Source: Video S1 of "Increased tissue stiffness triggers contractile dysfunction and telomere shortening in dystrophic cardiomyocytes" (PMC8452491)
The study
The authors make cardiomyocytes from human induced pluripotent stem cells (hiPSC-CMs) of Duchenne muscular dystrophy (DMD) patients, who lack dystrophin, and of controls. They compare calcium handling, contraction and telomeres, and test the effect of substrate stiffness on contraction.

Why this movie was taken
It is the bright-field view of a control hiPSC-CM in the traction force microscopy assay; companion movies show the fluorescent channel and a traction heatmap, and a matching set shows DMD cells. Single cells are seeded on micropatterns that give a 7:1 length:width shape, on a hydrogel with embedded fluorescent beads; bead displacement is used to calculate traction. Gels of 10 kPa (healthy heart) and 35 kPa (fibrotic heart) were used; which one is shown here is not stated. Single grey-scale panel, no fluorescent marker shown, 100 frames. No clock or scale bar; the frame interval is not given. The control line is not stated.

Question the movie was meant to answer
How does a single control cardiomyocyte on a patterned hydrogel move and change shape over time, as a reference for DMD cells?

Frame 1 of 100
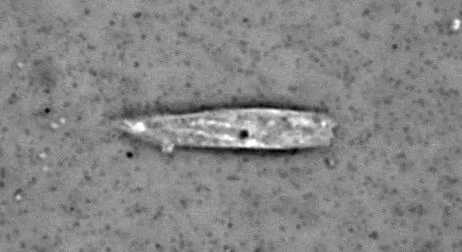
A single human cardiomyocite-like muscle cell derived from iPS cells sits alone on a soft hydrogel, held in a long, narrow form by the adhesive micropattern. It spans roughly five times its width, tapering at one end and blunt at the other, so it approaches but does not quite fill the intended 7:1 shape. Bright streaks running lengthwise through its body are probably bundles of myofibrils with mitochondria packed between them, although bright-field contrast cannot identify either, and no sarcomere striations are resolved.

In such cells, an action potential opens L-type calcium channels, the sarcoplasmic reticulum releases more calcium, and calcium binding to troponin lets myosin pull on actin. Sarcomeres shorten, and force passes through adhesions into the gel; calcium reuptake then allows relaxation. Dystrophin, which this control cell should have, links cortical actin to the membrane glycoprotein complex and the matrix, helping the membrane bear that load. The assay asks how well the cell shortens and pulls against a gel of defined stiffness.

For now the cell is attached and extended, with both ends anchored and no widespread blebbing. It looks close to rest, but a single frame cannot separate diastole from a weak contraction.

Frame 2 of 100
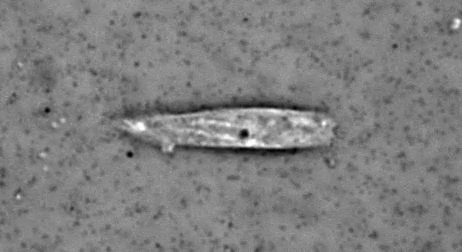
The cardiomyocyte does not visibly shorten or relax over this one-frame step. Both tips, the lengthwise streaks and the dark round body near mid-cell keep their positions relative to one another, and the gel beside the cell shows no coordinated shift toward its centre. Myosin-driven shortening would be expected to draw the two ends and the internal landmarks inward together, so the cell is probably between beats, with cytosolic calcium low and few cross-bridges cycling. With no known frame interval, a slow phase of the beat or a held contraction is not excluded.

Holding still is not the same as being free of load: adherent cardiomyocytes usually keep a resting tension on their matrix through actomyosin and adhesions, and bright-field cannot show it here. The earlier statement that both ends are anchored was an inference from the stretched shape; watching the tips during a beat will test it.

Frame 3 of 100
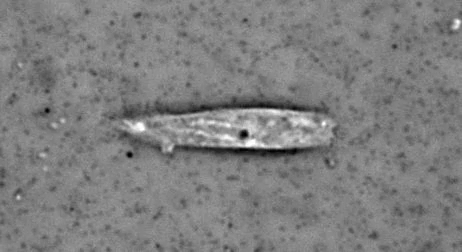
The cardiomyocyte stays quiet through a second interval: its tips, side edges and lengthwise streaks keep their spacing, and the slight shift in the close-up is shared by the gel, so it is not shortening. Two still steps in a row fit a cell between beats, when calcium has probably been pumped back into the sarcoplasmic reticulum or out of the cell and troponin-tropomyosin keeps most myosin off actin. A sustained contraction would look equally still, and only a later change in length can tell the two apart.

One correction: the dark round body was treated as an internal landmark, but similar dark spots lie on the bare gel, so it may be a particle above or beneath the cell rather than a vacuole or lipid droplet. The lengthwise streaks are safer markers of internal movement.

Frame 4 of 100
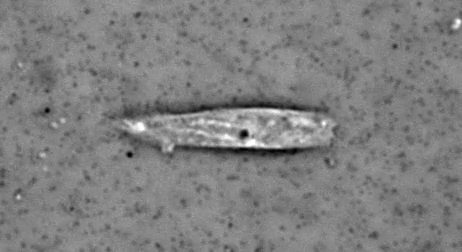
The cardiomyocyte is still not beating visibly: both tips hold their positions, and the lengthwise streaks and the bright granule near the blunt end keep the same spacing, while the gel alongside shows no inward pull. The small differences in texture within the cell are no larger than those between earlier frames, so they are not evidence of sarcomere shortening.

A third still step again fits the rest between beats. Many hiPSC-cardiomyocytes fire spontaneously because their immature membrane has little inward-rectifier potassium current (IK1) and some pacemaker current, so the membrane may be drifting slowly toward threshold now, before any calcium release moves the myofilaments. That is a guess, since neither voltage nor calcium is reported here, and if the cell is paced, the wait would instead reflect the stimulus interval.

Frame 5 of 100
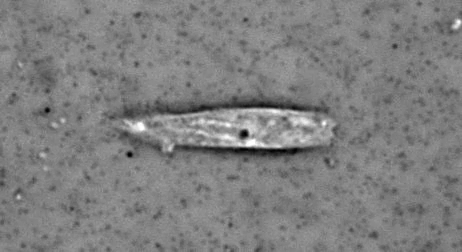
The cardiomyocyte stays mechanically quiet for a fourth interval. Its tapered and blunt ends keep their separation, the lengthwise streaks hold their spacing, and the small side projection near the tapered end stays put relative to the gel. The gel marks beneath the cell's flank do not move toward its middle either, so there is no sign of a new pull on the substrate.

The unchanged width adds a little to this: muscle keeps nearly constant volume, so a cell shortening along its axis would be expected to widen or thicken, and no widening is seen. Thickening would be hard to detect in this view. The simplest reading is still diastole, with too few cycling cross-bridges to shorten the cell, though a steady contraction would look the same until the length changes.

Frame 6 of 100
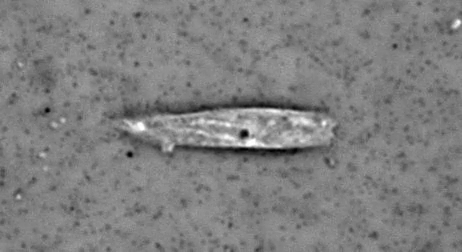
The cardiomyocyte remains mechanically quiet through a fifth interval. Both ends, the side projection and the lengthwise streaks keep their spacing, and the gel marks along the flank stay where they were, so neither the cell nor its substrate shows a contraction. The faint differences in internal texture are no larger than in earlier steps.

The lack of slow drift adds something: if the cell were still relaxing from a beat, the stretched gel should recoil and carry the tips outward, and no such creep has built up visibly since the first frame. That favours a settled diastole over the tail of a relaxation, probably with cytosolic calcium already low, although calcium is not measured here. A steady contraction, or movement too small to resolve, still cannot be excluded.

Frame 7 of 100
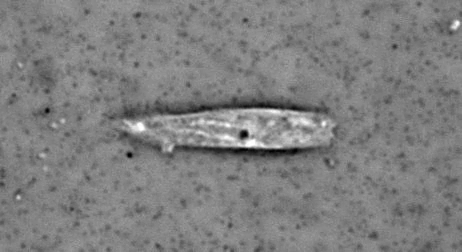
The cardiomyocyte stays in diastole through a sixth interval. Its end-to-end length has held to roughly a tenth of a percent since the first frame, and the slight displacement in the close-up is shared by marks on the bare gel well away from the cell, so it is not sarcomere shortening. A contraction would pull the two ends toward each other and drag the nearby gel inward, and neither happens here.

Troponin-tropomyosin is probably still limiting cross-bridge formation, with cytosolic calcium low, although calcium is not reported. These seven frames give a baseline length and landmark spacing against which a beat can be judged. That baseline may include resting tension held by actomyosin and adhesions, so it need not be the cell's unloaded length.

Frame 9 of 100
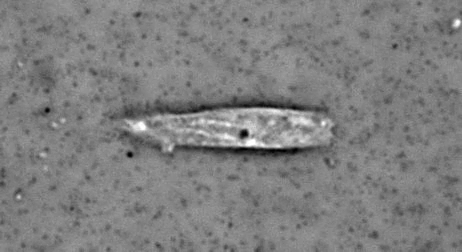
The cardiomyocyte contracts. Shortening starts at frame 8, when both ends have moved slightly inward, and by the current frame the tapered tip and the blunt edge have each moved toward mid-cell, taking about 1.2 percent off the cell's length. That is several times the scatter of the resting frames. The opposed direction of the two ends, with the gel far from the cell and the dark spot near mid-cell almost still, excludes a shift of the whole field and fits sarcomeres shortening along the long axis.

The upstroke takes only about two frames. Such a rapid start in both halves fits an action potential spreading over the cell and releasing calcium throughout it, so that troponin frees myosin-binding sites on actin nearly everywhere together; voltage and calcium are not reported, so this is inferred. The shortening is small because both ends are probably held by adhesions to an elastic gel, so much of the work may go into tension rather than length change.

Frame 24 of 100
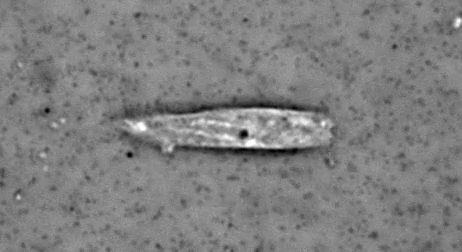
The cardiomyocyte is now at the height of a second beat. It first relaxed from the earlier contraction, with both ends back at their resting positions by about frame 12 or 13, then lay still until about frame 21. From frame 22 the tapered tip and blunt edge moved inward again, reaching about 1.3 to 1.4 percent shortening at frames 23 and 24. The two contractions are about 14 frames apart and nearly equal in size.

The beat is a repeating cycle: a fast upstroke of about two frames, a recovery of about three, and a longer quiet diastole. The return outward would follow calcium removal by SERCA and sodium-calcium exchange, cross-bridge detachment, and recoil of the strained gel and titin. The rhythm could be the cell's own, or set by pacing, which the movie does not report.

Between the two beats the ends regained their diastolic positions, so the adhesions held without visible slip. Small shortening need not mean weak force, because a gel that resists keeps an anchored cell nearly isometric. Any protective role of dystrophin needs the DMD comparison.

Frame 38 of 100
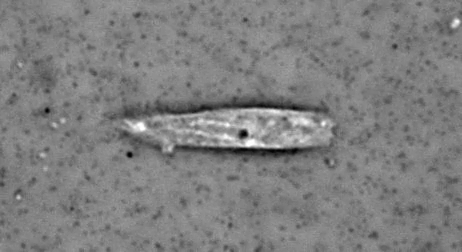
The cardiomyocyte has just made a third beat and is caught about halfway through relaxing. After recovering from the second beat by about frame 27 and resting until frame 35, it shortened within two frames to about 1.5 percent at frame 37. Now the ends are moving back out but roughly half of the shortening remains. This beat follows the second by about 13 frames, so the rhythm is close to regular.

Relaxation is slower than contraction: the upstroke takes one to two frames, while the previous beat needed about three to return to rest. That asymmetry fits calcium entering and leaving the store quickly at the start, then being cleared more gradually by SERCA and sodium-calcium exchange while cross-bridges detach.

The cell also pulls on its substrate. Taken over the three beats, the gel just beyond each end moves slightly toward the cell at peak shortening, by much less than the tips themselves, while gel farther away stays put. Force is therefore reaching the matrix through adhesions near the ends, although its size cannot be read from bright field. The cell returns to the same diastolic length after each completed beat, so no slip or tip retraction is visible.

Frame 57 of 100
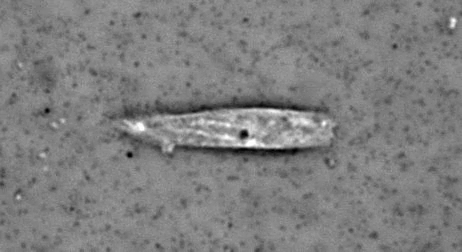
The cardiomyocyte completes another beat in this interval and is at rest again now. It finished relaxing from the third beat by about frame 40, lay still, began to shorten at frame 49, held about 1.3 percent shortening at frames 50 and 51, and was back at its resting length by about frame 53. Both ends moved inward together as before, about 13 to 14 frames after the previous beat.

The two halves of the cell do not seem to relax quite in step. At the peak each half has shortened by a similar fraction. One frame later, as both ends move outward, the dark spot and the texture around it shift slightly toward the tapered end before returning. The blunt half therefore lengthens first while the tapered half stays shortened a little longer, as also happened in the earlier beats. Small differences in calcium removal, sarcomere order or adhesion between the halves could cause this; none of them is imaged here. The dark spot's movement with the nearby cytoplasm also suggests that it lies in or on the cell rather than in the gel.

The recovered length shows that each cycle leaves little residual strain, as expected when calcium is cleared, cross-bridges release and an elastic gel recoils.

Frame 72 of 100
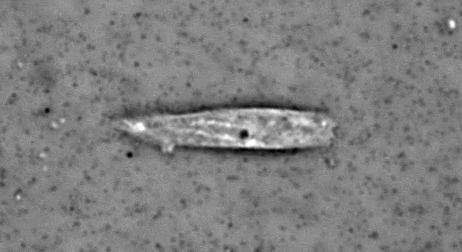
The cardiomyocyte beats once more in this interval and has returned to diastole. It begins to shorten at frame 62, reaches about 1.2 percent at frames 63 and 64, with tapered tip and blunt edge moving inward together, and regains its resting length by about frame 66. The beat comes about 13 frames after the one before and is similar in size, so the rhythm and strength of contraction are steady.

The cell widens very slightly as it shortens. Over the beats so far, its two flanks move apart by less than half a percent of the width at the peak, and most of this is on the flank opposite the side projection. Muscle keeps nearly constant volume, so a shortening of just over one percent should be taken up by a small widening, a small thickening, or both; thickening cannot be seen in this view.

The side projection moves only slightly with the beat and does not grow. This argues against an expanding bleb or active crawling there, although it could be a stable membrane tab or attached material. Stable rhythm and diastolic length describe mechanical function in this cell; they do not measure traction or dystrophin's contribution.

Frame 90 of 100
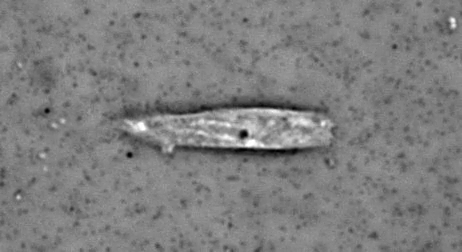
The cardiomyocyte is at the peak of a contraction. A beat at frames 76 to 79 reached about 1.4 percent shortening at frame 77 and relaxed fully, and after a quiet diastole the cell began to shorten again at frame 89. Now the tapered tip and the blunt edge are both drawn inward, by about 1.3 percent of cell length together. The interval is again about 13 frames, so seven beats have now come at nearly even spacing.

The amplitude has not faded since the first beats, which suggests that the calcium supply to the myofilaments and the energy supply to cross-bridges and pumps remain adequate over this recording, although neither is measured.

The cell also shows no hypercontracture. In other cardiomyocytes, sustained calcium overload keeps cross-bridges cycling until the cell shortens lastingly and may round up. Full recovery of length between beats argues against such gross failure here and fits calcium falling back after each beat. A milder rise in resting tension could still be hidden by firm adhesions and a resisting gel. This is a reference for a control cell, not evidence that dystrophin maintains it.

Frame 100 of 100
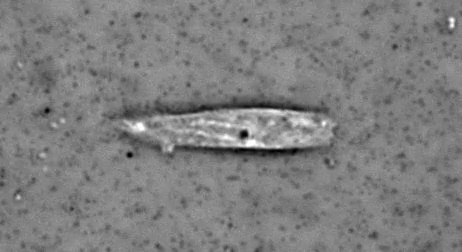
The cardiomyocyte relaxes from its seventh beat and ends the movie in diastole. Its ends moved back out over about three frames, the resting length was regained by about frame 93 or 94, and no further shortening follows up to the last frame. This quiet time is shorter than the usual gap, since only ten frames have passed since the last peak and beats have come about every 13 to 14, so it is the normal pause of the cycle rather than a stop.

The final diastolic length matches that of the first frames to about a tenth of a percent. The adhesions, probably integrin-based and coupled to aligned myofibrils, have therefore carried seven contractions without visible slip, and the cell has not migrated or lastingly changed shape.

A cell that shortens by only just over one percent may still pull strongly, because the gel resists it. Bead displacement and gel stiffness are needed to turn this movement into force, and matched DMD cells to judge dystrophin's role.

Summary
The control cardiomyocyte beats rhythmically while anchored along its long axis. In such cells, a calcium rise lets myosin shorten aligned sarcomeres against adhesions and an elastic gel; calcium removal and recoil then restore length. Here the cell made seven contractions, with peaks at about frames 9, 23, 37, 50 to 51, 64, 77 and 90, spaced 13.5 frames apart on average (range about 13.0 to 14.3). In each, both ends moved toward mid-cell and the cell shortened by about 1.2 to 1.5 percent, with a very slight widening. The upstroke took about two frames and the return about three to four, followed by a longer still diastole. The gel just beyond each end was drawn slightly inward at the peaks. Amplitude did not fade, and resting length was the same at the start and the end, with no retraction, spreading or hypercontracture. Calcium and force were not measured, and the frame interval is unknown, so rate and speed cannot be given in real time.

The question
Answered for movement and shape. The control cell keeps a stable, elongated, attached form and does not migrate; what moves is a regular, brief, fully reversible shortening from both ends. The movement is easy to miss by eye, but it stands far above the scatter of the resting frames. The supplied kymograph cannot show it because its line crosses a particle far from the cell. The companion control movies agree: beads beneath the two ends move inward at a similar interval, and the traction map shows pulses of traction in two patches toward the ends. Other work on patterned hiPSC cardiomyocytes also finds the largest gel displacement and traction at and around the ends (PMC5884520). Small shortening does not mean weak force on a resisting gel, so force needs the calibrated bead data and the gel's stiffness.

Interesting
1. The beats are nearly even, which fits either a steady spontaneous rhythm or pacing. hiPSC cardiomyocytes are often spontaneously active because inward-rectifier current is small (PMC10751953), while related traction studies paced cells at 1 Hz (PMC11208611). The regularity is clear, its cause is not. A stated frame rate, or a recording with the stimulus off, would settle it.

2. The two halves shorten by similar fractions, but the blunt half lengthens about one frame before the tapered half, so mid-cell contents shift briefly toward the tapered end in each beat. Uneven calcium removal, sarcomere order or adhesion could explain it. The lag repeats in all seven beats but is near one frame long. Fast calcium imaging with labelled sarcomeres and vinculin would distinguish these.

3. The companion DMD cell also beats, at about 15 frames, and shortens by a similar fraction, but mostly from one end, and its length recovers over more frames. This is one cell of each kind, with the stiffness and frame rate of each recording unstated, so it may be cell-to-cell variation. Measuring symmetry and relaxation time in many cells on each gel would test whether it belongs to dystrophin loss.

